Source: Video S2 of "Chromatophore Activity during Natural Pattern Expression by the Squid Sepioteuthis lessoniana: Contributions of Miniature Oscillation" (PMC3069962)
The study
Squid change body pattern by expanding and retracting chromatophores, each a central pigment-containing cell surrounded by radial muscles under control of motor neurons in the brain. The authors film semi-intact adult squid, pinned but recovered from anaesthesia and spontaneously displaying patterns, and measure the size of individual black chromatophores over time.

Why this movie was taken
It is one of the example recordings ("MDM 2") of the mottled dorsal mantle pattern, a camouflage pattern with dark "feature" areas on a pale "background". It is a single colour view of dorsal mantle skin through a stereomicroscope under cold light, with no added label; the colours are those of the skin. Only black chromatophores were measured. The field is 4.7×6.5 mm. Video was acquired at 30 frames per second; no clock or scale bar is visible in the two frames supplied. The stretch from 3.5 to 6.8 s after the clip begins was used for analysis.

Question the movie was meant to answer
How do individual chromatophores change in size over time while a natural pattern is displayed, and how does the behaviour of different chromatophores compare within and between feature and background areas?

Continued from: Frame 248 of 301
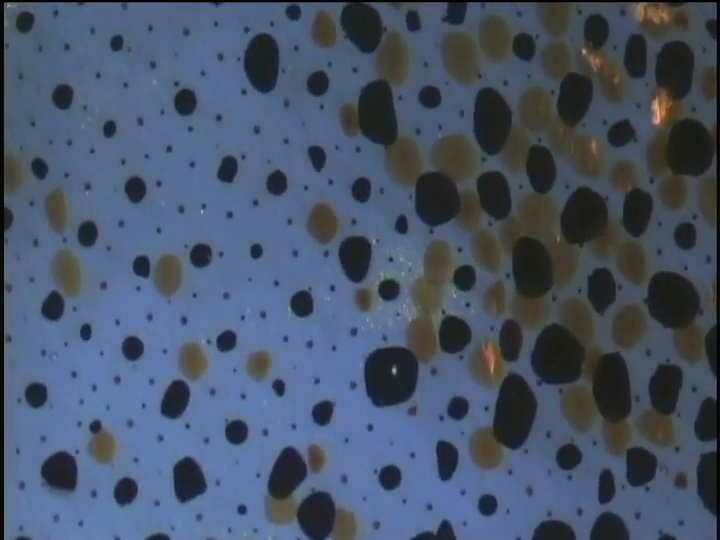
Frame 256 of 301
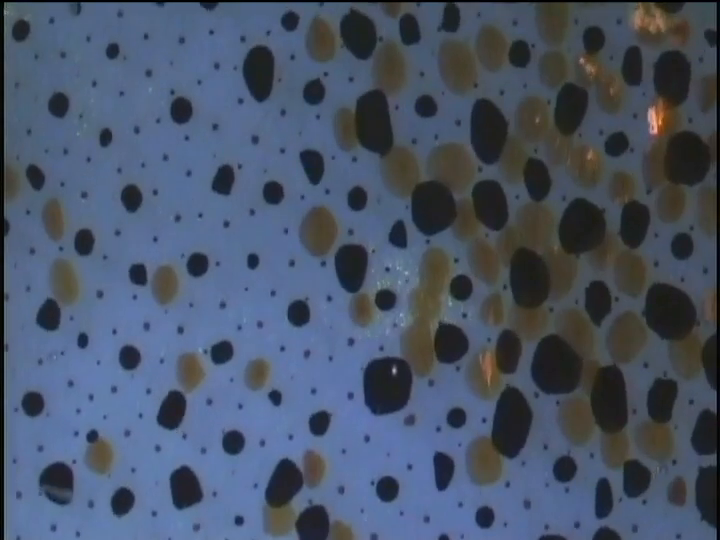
A brief motor volley reaches the background black chromatophores, while the light-pigmented cells that had just closed reopen at a slower pace. The cell below the squarish edge cell draws out its usual blunt corner within 0.1 s, then recoils and is nearly round by the end; the oval and trapezoidal cells and some of the distant group swell and shrink on a similar schedule.

The light cells beside the tapered cell and the upper cell of the lower pair widen from about the time of the black peak and stay open as those black cells recoil, as do others near the upper border. Shared onset is possible, but their drive clearly outlasts the black pulse. Their earlier closure was therefore a short lapse, not a lasting loss of drive.

The squarish cell loses about a quarter of its area as its own late swelling subsides, but stays stretched. A few black cells near the upper border end larger and more angular, so boundary units are again being exchanged rather than driven together.

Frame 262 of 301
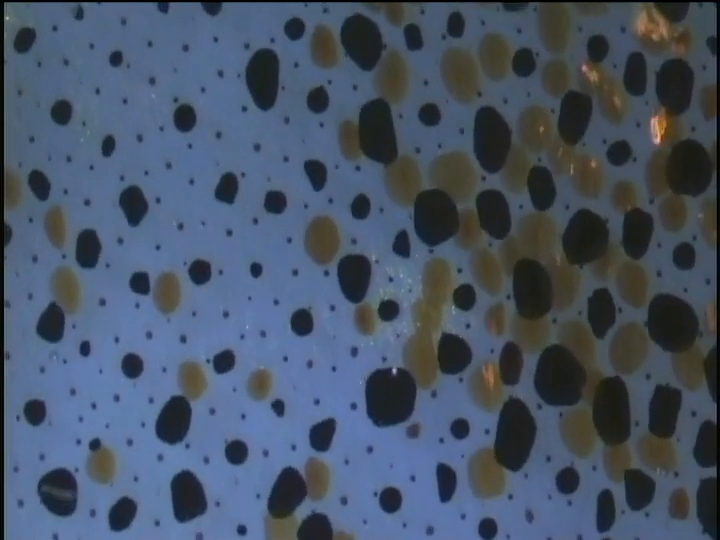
Another motor volley reaches selected background units about 0.4 s after the last one. Their black chromatophores stay small for the first 0.1 s or so, then widen over the final two frames. The cell below the squarish edge cell again goes from nearly round to its blunt corner, and the oval and trapezoidal cells swell. Part of the distant group stretches into ovals and angular shapes, while round cells among them barely change, so this drive is selective too.

The squarish cell, slightly narrowed at first, widens mainly in the last frame, close behind the background, which fits partly shared phasic input on top of sustained tension. Some feature cells turn more angular as well, but a narrow one just inside the edge ends slimmer, so the feature is not driven as one.

The light-pigmented cells that had reopened stay open without a matching jump, suggesting that their drive is again separate from the black-cell pulse.

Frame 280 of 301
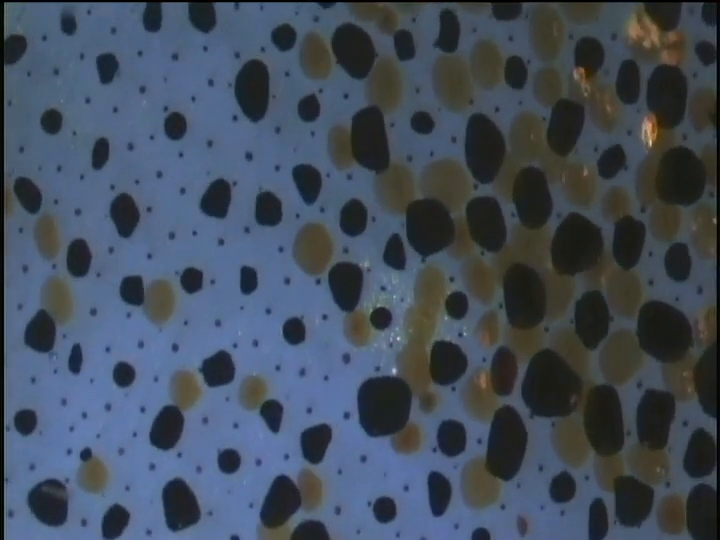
After a lull of about a third of a second, a much broader motor volley reaches the background, recruiting black chromatophores that joined earlier pulses weakly or not at all. The cell below the squarish edge cell rounds up, stays small, then redraws its blunt corner in the last 0.2 s, reaching about three times its resting area. Several black cells toward the upper border become angular at the same time. Very small black cells are drawn into narrow or boxy shapes, starting about 0.1 s later. Some round neighbours still barely change, including cells that did widen in the burst at 0.6 s, so even this volley does not repeat that one. Feature cells, including the one between the squarish cell and the large feature discs, also widen, so input is partly shared and the black-cell contrast weakens.

The squarish cell narrows and partly rewidens during the lull, before reaching its widest state with the final volley, so it receives at least some input the background does not.

A small brownish chromatophore beside it opens within 0.1 s, before the black volley, and stays open; another nearby opens alongside the volley. Their differing onsets suggest that even neighbouring brownish cells are driven separately.

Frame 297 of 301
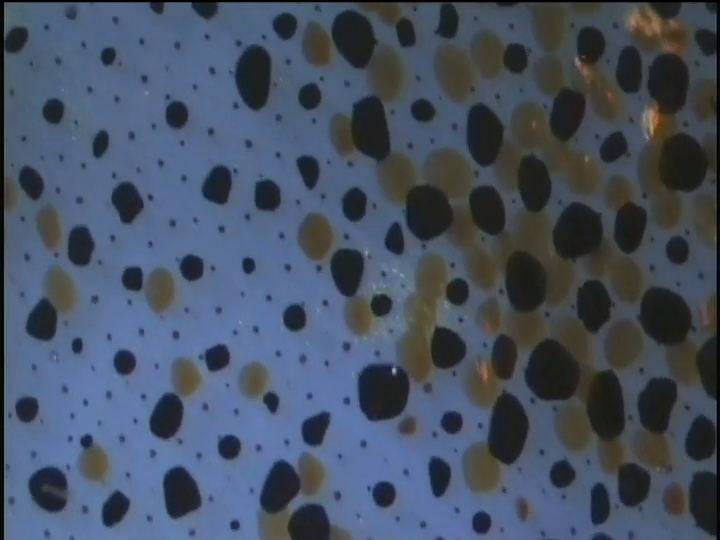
The broad motor volley fades, and the pulses that follow recruit a narrower set of background units. The cell below the squarish edge cell recoils within 0.1 s, redraws its blunt corner about 0.2 s after its first peak, rounds up again, and is being drawn out once more at the end, roughly 0.4 s later. A distant black chromatophore turns angular at about the same times. The very small boxy cell, by contrast, shrinks to a near-dot and misses both later pulses, as do several cells near it. These probably belong to units that need stronger or different drive to fire.

The feature loses some of its drive too: a few of its smaller black cells shrink and become rounder, while the largest discs stay wide. The squarish cell narrows only slightly and keeps its corners, so its sustained tension persists and contrast partly recovers.

The two brownish chromatophores that had opened beside it close gradually, without following the black-cell pulses. Their drive probably tapers separately, so their opening was transient.

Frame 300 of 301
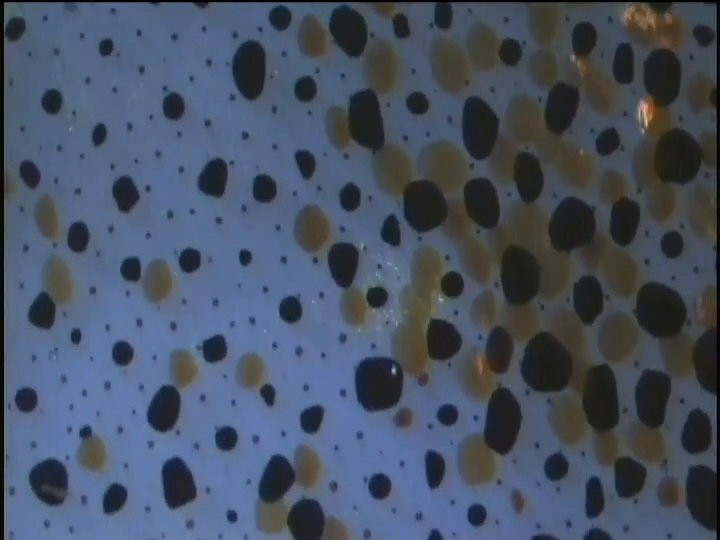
The latest motor pulse is ending, and the background black chromatophores that answered it are recoiling. The cell below the squarish edge cell keeps its blunt corner for about one frame, then shrinks and loses most of its point over the next 67 ms or so. Such a quick return fits elastic recoil as the radial muscles on that side relax. Several distant background cells narrow at the same time, and the oval and trapezoidal cells shrink slightly, while small round cells barely change, probably because this pulse never recruited them.

Some slimmer feature cells narrow too, and the squarish cell loses about a tenth of its area, so the fall in drive is partly shared across the boundary. The squarish cell and the largest feature discs still stay wide and angular, consistent with continuing tonic drive. The light-pigmented cells mostly hold.

The clip therefore closes with the mottle intact while individual black cells still fluctuate: the pattern looks steady as a whole, but pulses keep passing through a set of its motor units while neighbouring cells stay still. The skin's uniform drift cannot explain these unequal shape changes.

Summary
Squid chromatophores are pigment sacs stretched by radial muscles under direct motor control, and they recoil elastically when those muscles relax. At the start most black chromatophores were small, with the larger ones concentrated in the feature. A few feature cells widened first; at about 0.5–0.6 s a burst recruited most black cells and many lighter ones. Background cells mostly recoiled within 0.25–0.5 s.

From about 0.9 s, smaller pulses followed to the end of the clip, about three per second, with gaps of roughly 0.1–0.6 s. They reached the same core set of background cells almost every time. Other background cells answered the first burst and then stayed still, and a few joined only some pulses. At about 2 s the squarish edge cell, the oval, the trapezoidal cell and the lower oval pair stepped up to a raised level, on which pulses continued. Many large feature cells stayed wide, probably under tonic drive. At about 8.2 s several light-pigmented cells closed, reopening by 8.5 s. A broader volley at 9.3 s weakened the contrast, which partly recovered by 9.9 s.

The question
Size is not static during the mottle. In the analysed period the core background cells widen and recoil about three times a second, often doubling in area, while large feature cells vary by only about 5–10% around a large size. Within the background, behaviour splits: responders keep nearly the same time even 2–3 mm apart (area correlations mostly 0.8–0.99; 99% of time-shifted comparisons fall below 0.2), whereas round neighbours vary by only 2–3% (frames 121–181). Feature cells are moderately correlated with one another (median 0.4). Across the two areas correlation is weak (median about 0.1), although some pulses are shared (frames 181, 280). The squarish cell fluctuates more with feature-edge cells than with the background cell below it. So neither area is a single unit, and the boundary is not strict. Over a quarter of the stored frames are repeats, so lags below about 0.07 s are not reliable. Motor firing is inferred, and this is one animal and one patch.

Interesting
1. The cell below the squarish one draws out the same blunt corner, within about 12° of direction, at every pulse (frames 18–300). Subsets of its radial muscles may have separate innervation; in cuttlefish, three or four independently driven sectors per chromatophore have been inferred (PMC13345625). I am sure of the repeated shape, less of the cause, since uneven attachment could also produce it. Stimulating single motor axons while imaging muscle calcium would test this.

2. Widely separated background cells share almost every pulse, at uneven intervals (spread about 30% of the mean). A common premotor input seems likelier than a regular oscillator; a single motor neuron with a very wide field is another possibility. My confidence is high for the shared timing and low for its source. Chromatophore nerve recordings with nerve section would test it.

3. Brownish and light-pigmented cells open or close on slower schedules, some outlasting black pulses (frames 18–34, 134, 248–256). Separate motor pools are likely, in line with evidence that single motor neurons mostly innervate chromatophores of one colour (PMC13345625). Local skin tension and overlap by black discs, which can hide light cells, remain alternatives. Measuring all colour classes together with skin strain, then stimulating identified motor neurons, would separate these.

